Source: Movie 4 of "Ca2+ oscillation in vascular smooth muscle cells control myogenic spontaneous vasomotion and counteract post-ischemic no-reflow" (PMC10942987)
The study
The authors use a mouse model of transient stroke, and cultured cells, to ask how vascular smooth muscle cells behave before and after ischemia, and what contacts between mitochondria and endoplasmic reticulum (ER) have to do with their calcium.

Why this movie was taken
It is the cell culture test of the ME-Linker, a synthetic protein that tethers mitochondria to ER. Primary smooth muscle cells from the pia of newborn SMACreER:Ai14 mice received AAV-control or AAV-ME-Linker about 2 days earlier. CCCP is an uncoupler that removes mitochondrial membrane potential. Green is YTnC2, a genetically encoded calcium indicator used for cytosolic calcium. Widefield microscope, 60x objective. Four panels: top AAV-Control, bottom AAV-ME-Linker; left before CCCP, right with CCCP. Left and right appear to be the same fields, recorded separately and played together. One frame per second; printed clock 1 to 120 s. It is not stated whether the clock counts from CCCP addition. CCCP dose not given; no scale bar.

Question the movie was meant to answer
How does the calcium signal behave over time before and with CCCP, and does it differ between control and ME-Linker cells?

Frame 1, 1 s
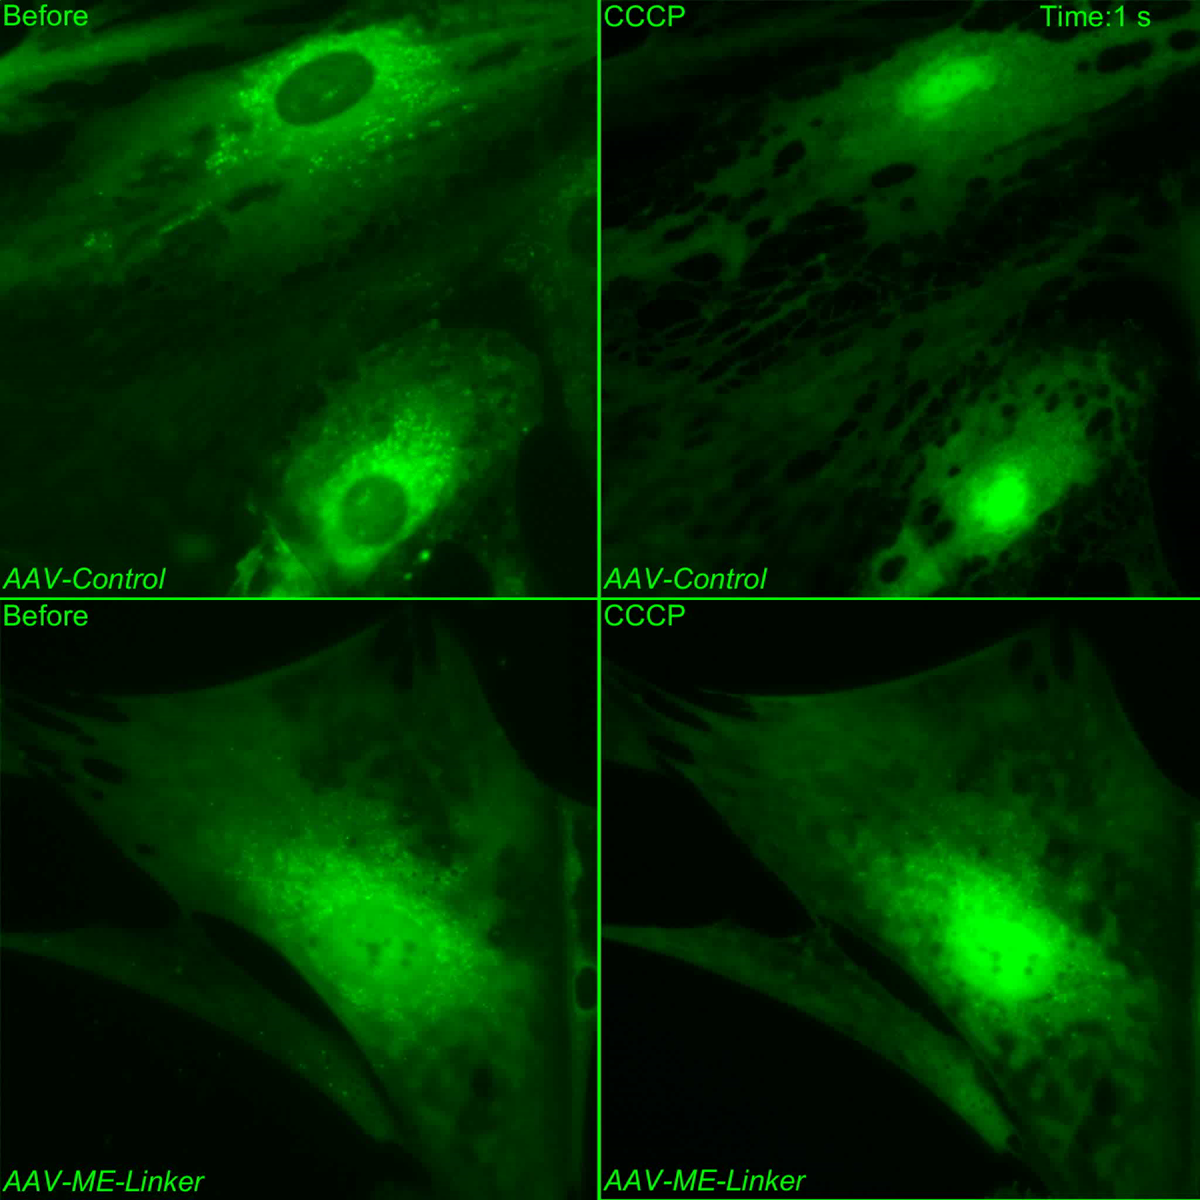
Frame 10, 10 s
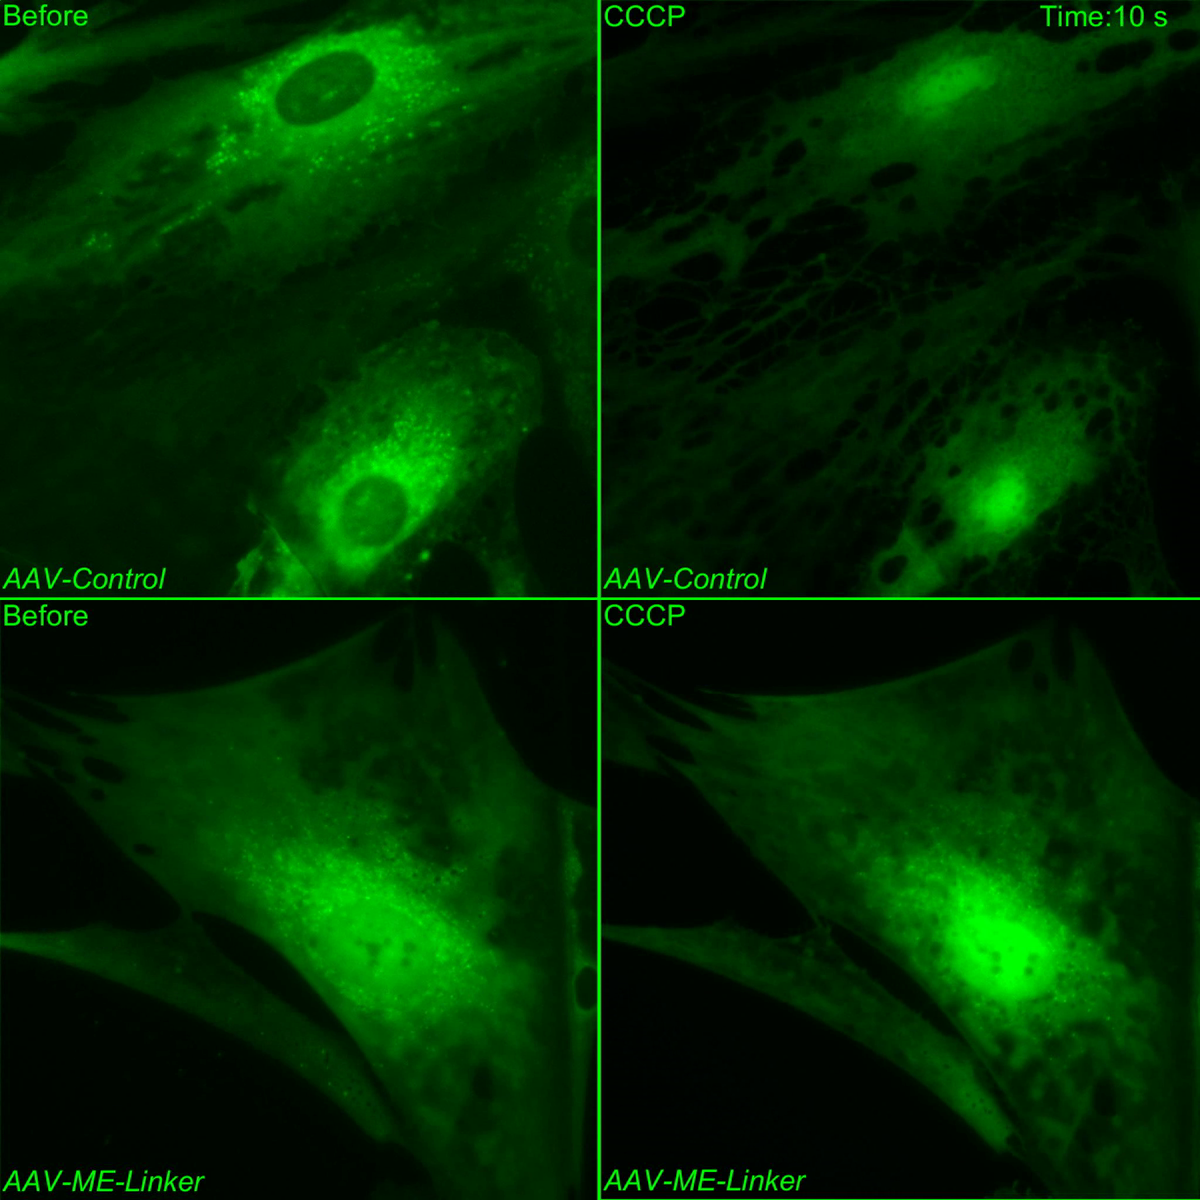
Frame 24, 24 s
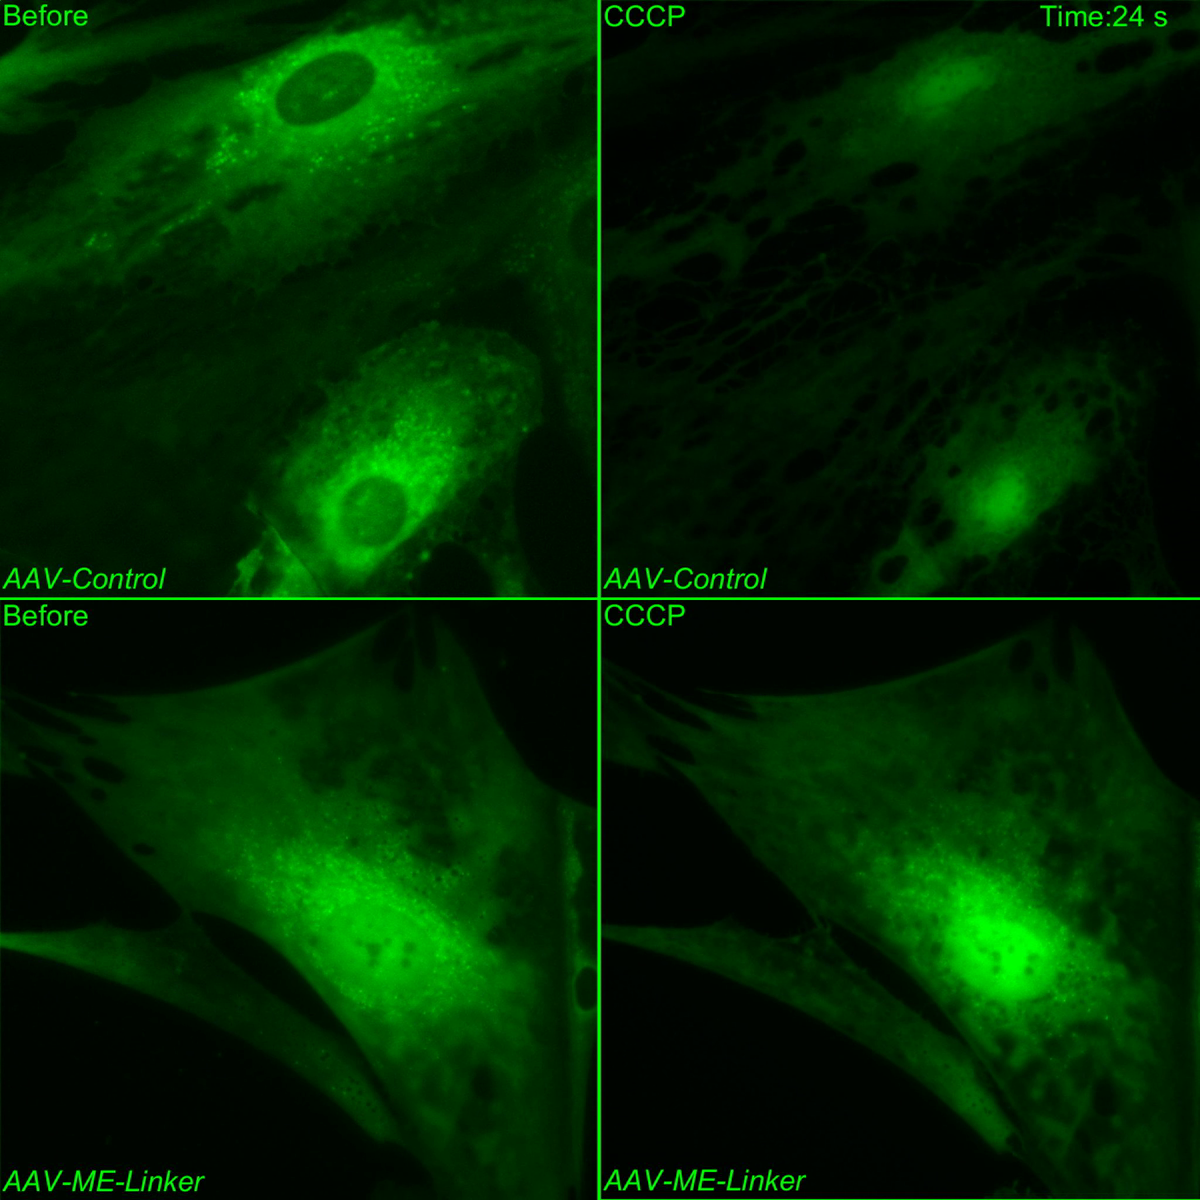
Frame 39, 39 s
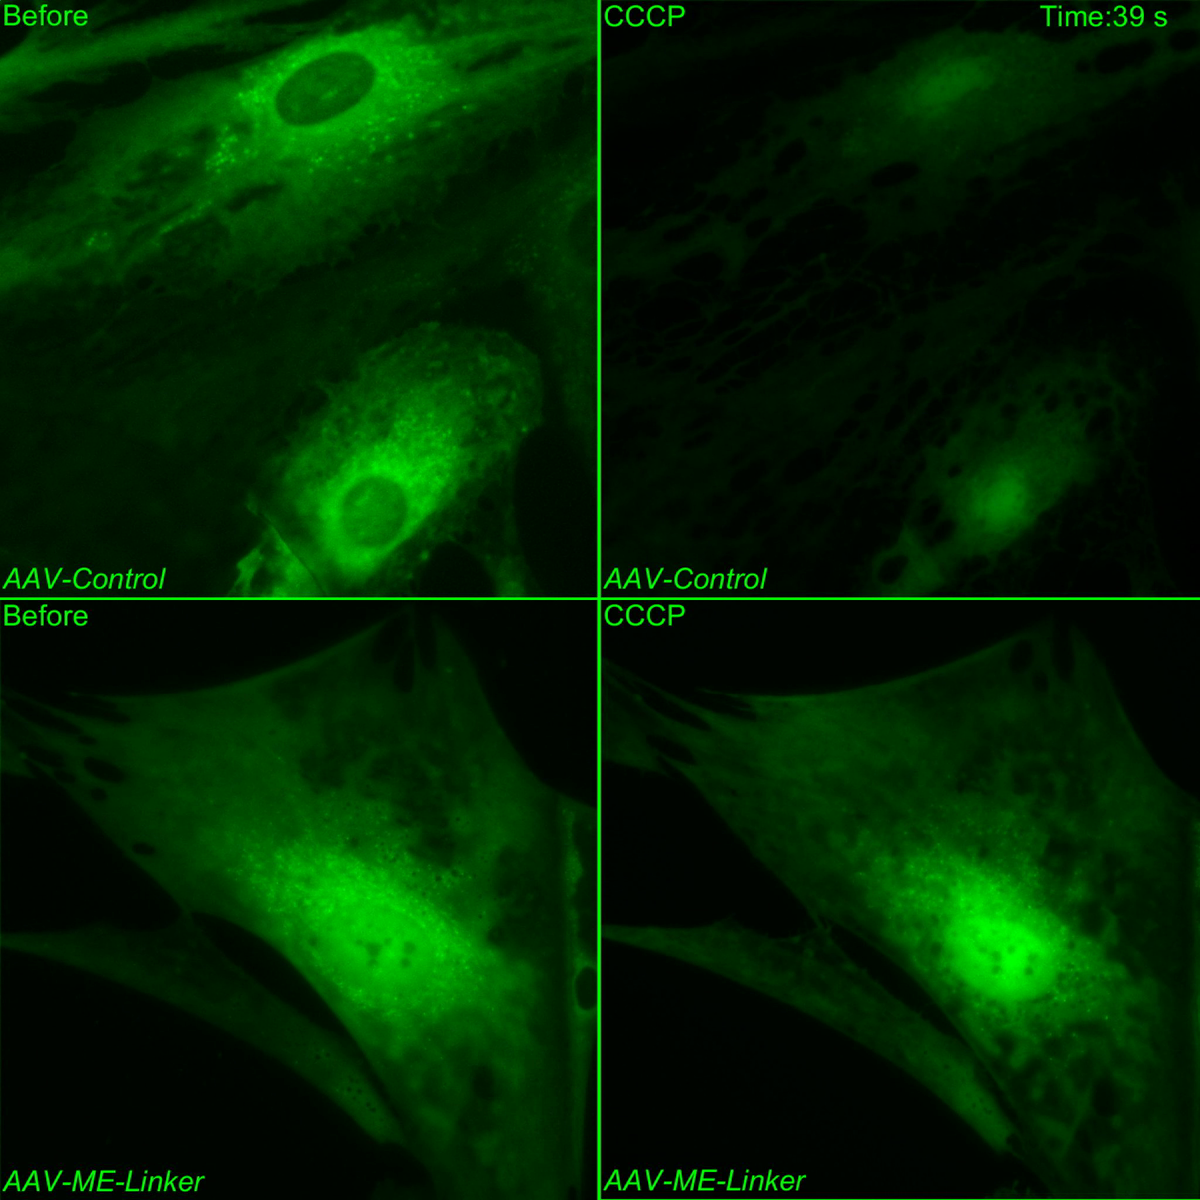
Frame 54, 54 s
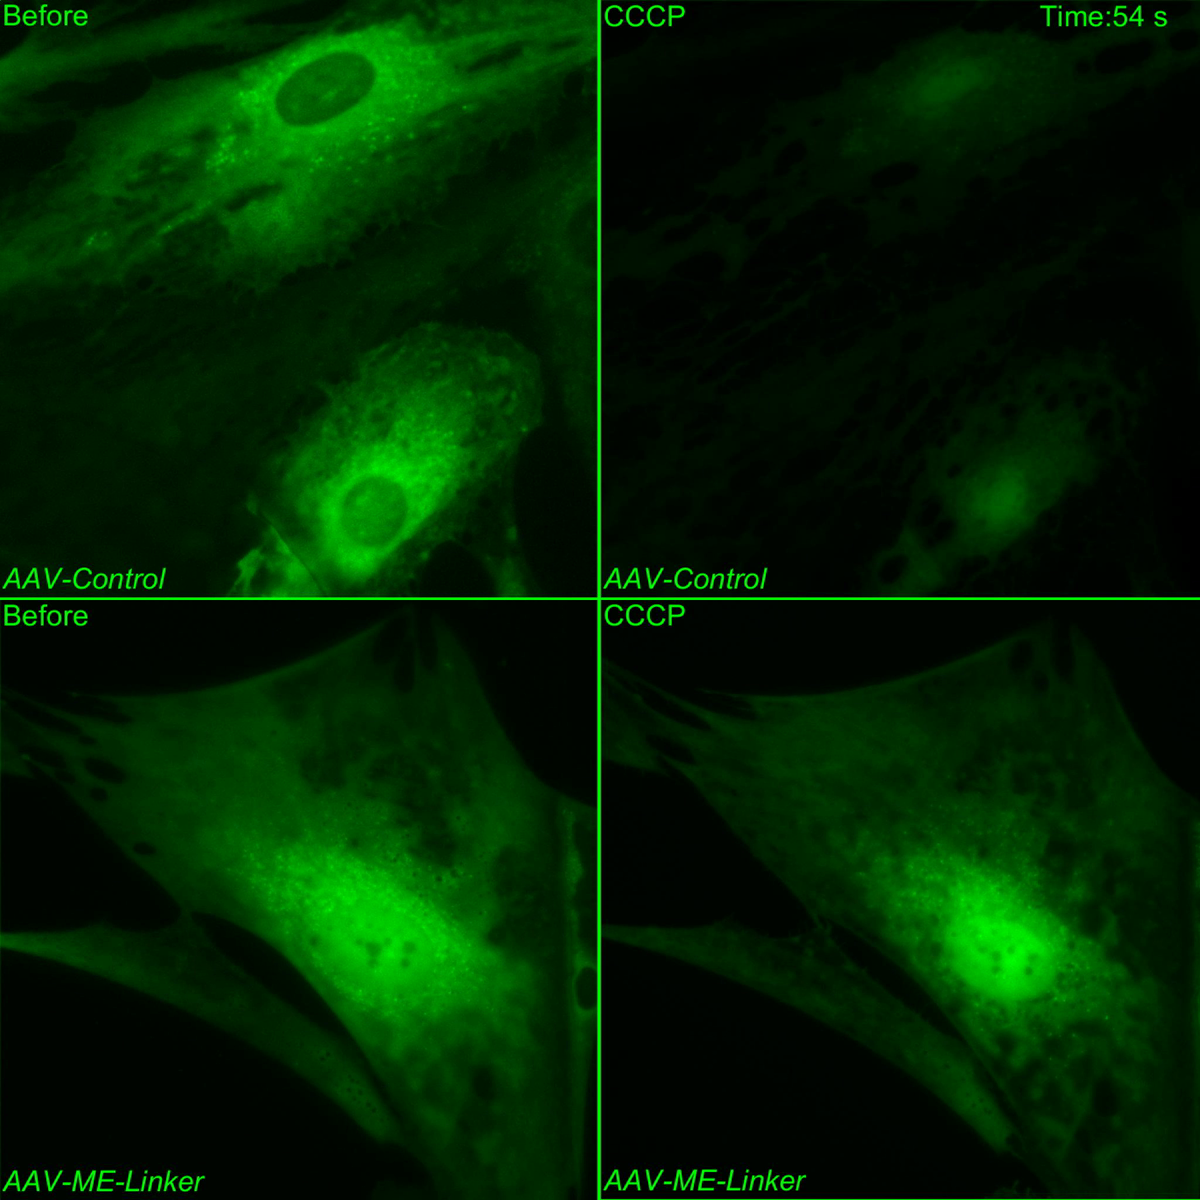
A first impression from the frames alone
Cells fade at very different rates with CCCP, even two cells in the same ME-Linker field. Seen: by 120 s the control cells are at about a sixth of their starting signal, the main ME-Linker cell at about 60% and its slender neighbour at about 40%. The control loss is fastest at first and slows, while the main ME-Linker loss is closer to steady. Inference: two cells in one field share illumination and drug, so bleaching alone cannot explain their difference unless their indicator pools, background or light exposure differ. The cell's own state probably sets the rate: calcium clearance, acid load, membrane leak or linker dose. The slender cell lies between control and the main cell, which would fit graded linker expression, but also its thinner shape and higher surface-to-volume ratio.

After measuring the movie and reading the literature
Neighbouring cells fade differently after an uncoupler
In one dish of linker-treated muscle cells given the uncoupler CCCP, three cells in the same view ended at about 100%, 66% and 41% of their starting signal, which simple uniform bleaching cannot give; why they differ (calcium, acid, loss of the sensor) was not tested.

Three cells share one ME-Linker field with CCCP, and they end differently. The main cell keeps about 66% of its indicator signal over two minutes, the slender cell 41%, and a third cell cut by the left edge, missed by the first reader, 98-101%. For the two larger cells this is not optical: pixels of equal brightness end at 0.65-0.66 and 0.41-0.42, a regression insensitive to background gives 0.675 and 0.405, and the ratio steps at their border. In the control field the two bright cells fade together, within 1% to 90 s and 4% at the end. So cell-to-cell divergence is seen in 1 of 2 fields.

The cause is untested. No reference protein, pH probe, membrane marker, calibration or linker reporter is present, and the display scale between panels is unknown.

The slender cell fired 6-10 large transients per region before CCCP and none of 10% or more in 3 of 3 body regions afterwards. Its fall does not slow, and steps up near 30 s in 2 of 3 regions; the third is erratic. The main cell slows a little. Differing calcium levels and clearance are one reading. Against it, the apparent rise of the slender cell relative to the main cell between recordings is about twofold against some main regions and absent against another. Acidification and loss of sensor fit about as well.

Bleaching needs care. Published YTnC2 bleaching is fast enough to matter, and a mix of fading and non-fading pools can nearly turn the slender curve into the main one. But a cell in the same view that does not fade, a rising rate in the slender cell and stable Before panels speak against bleaching as the sole cause. Compensating calcium rise or weaker light at the edge could still hide bleaching in the third cell.

Graded linker dose is not supported. The culture construct has no reporter, and the slender cell is between control and main only at the end: it starts at about a quarter of control's 0.022-0.024/s and does not slow as control does. The control-versus-linker contrast itself may be field-wide, since even the darkest control region falls.

The paper reports oscillations, not fading. Its kymographs show one dimming cell per group, its reviewers raised the signal loss, and the authors conceded they lacked evidence of sensor integrity. Silencing of events by CCCP is known in endothelium. What remains is a small caution, from three cells: single traces in this movie should not be read as group effects.

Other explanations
Acidification (20%). For: FCCP lowers pH in heart; YTnC2 signal and range depend on pH, pKa 5.79 saturated. Against: large pH shift needed; the fragment does not fade at all. pH not measured. 
Loss of sensor or early damage (20%). For: whole-cell, non-slowing decline, transients stop. Against: outline intact, 47 kDa sensor. No membrane marker. 
Bleaching (5% as sole cause of the cell differences; unknown share of main and control fading). For: YTnC2 widefield half-time 123 s at 1 mW/cm2, close to the early rate; and a non-fading pool of 55-61% with a faster pool fits main from the slender curve better than one exponent (rms 0.005-0.0075 versus 0.011-0.015), so my exponent drift (about 1 to 2) alone does not exclude bleaching with pools. Against: that fit leaves structured residuals (lag-1 0.84-0.89); slender rate rises; the third cell keeps 0.98-1.01 in the same view, unless calcium rise there offsets bleaching or edge light is weak; Before panels do not fade. 
Background, thickness as optics, drift, saturation (under 5%): checks. Surface-to-volume as biology is not excluded. 
Graded linker dose (10%): untestable, culture construct has no linker reporter. Slender is between control and main only in end point: it starts at about a quarter of control's rate and does not slow as control does.

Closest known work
Nearest: PMC10942987 (opened, source): same movie, group oscillations and admitted basal loss; new here is only that cells of one linker field fade unequally. 
PMC10626279 (opened, YTnC2): pH dependence, bleaching half-time, enters nuclei; no CCCP. 
PMC6341391 (opened, arterial endothelium): 5 uM CCCP cuts spontaneous events from 48 to 3 per min per mm2; same silencing, no cell-specific fading in the passages read. 
PMC10455170 (opened, neurons): 10 uM CCCP for 10 min stops global events, longer raises calcium; different cells. 
PMC6095129 (opened, heart): FCCP acidifies. 
PMC3857829 (abstract opening only): FCCP reversibly raises basal calcium in cardiomyocytes.

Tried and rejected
Unequal background and thickness as optics: rejected. Illumination gradient for main versus slender: rejected by border steps; for the edge fragment not fully excluded. Drift: under 1 px. Sharpness proxy: spoiled at frame 90 by drawn arrows, not used, so focus is judged only by eye. Pre-existing difference: slender/main about 0.27 and 0.26 at start and end of Before. My first claims now narrowed: a shared early fading rate (only 2 of 3 slender ROIs, and the third cell does not fade); steadily accelerating loss (2 of 3 ROIs step up, one erratic); more than doubled relative brightness (region-dependent, 0.94 to about 2.4 fold); bleaching excluded by exponent (a two-pool form fits better than expected). Linker effect on control-versus-linker fading: not accepted, since the control cells and the darkest control region fall together, as a field-wide factor such as exposure would give.

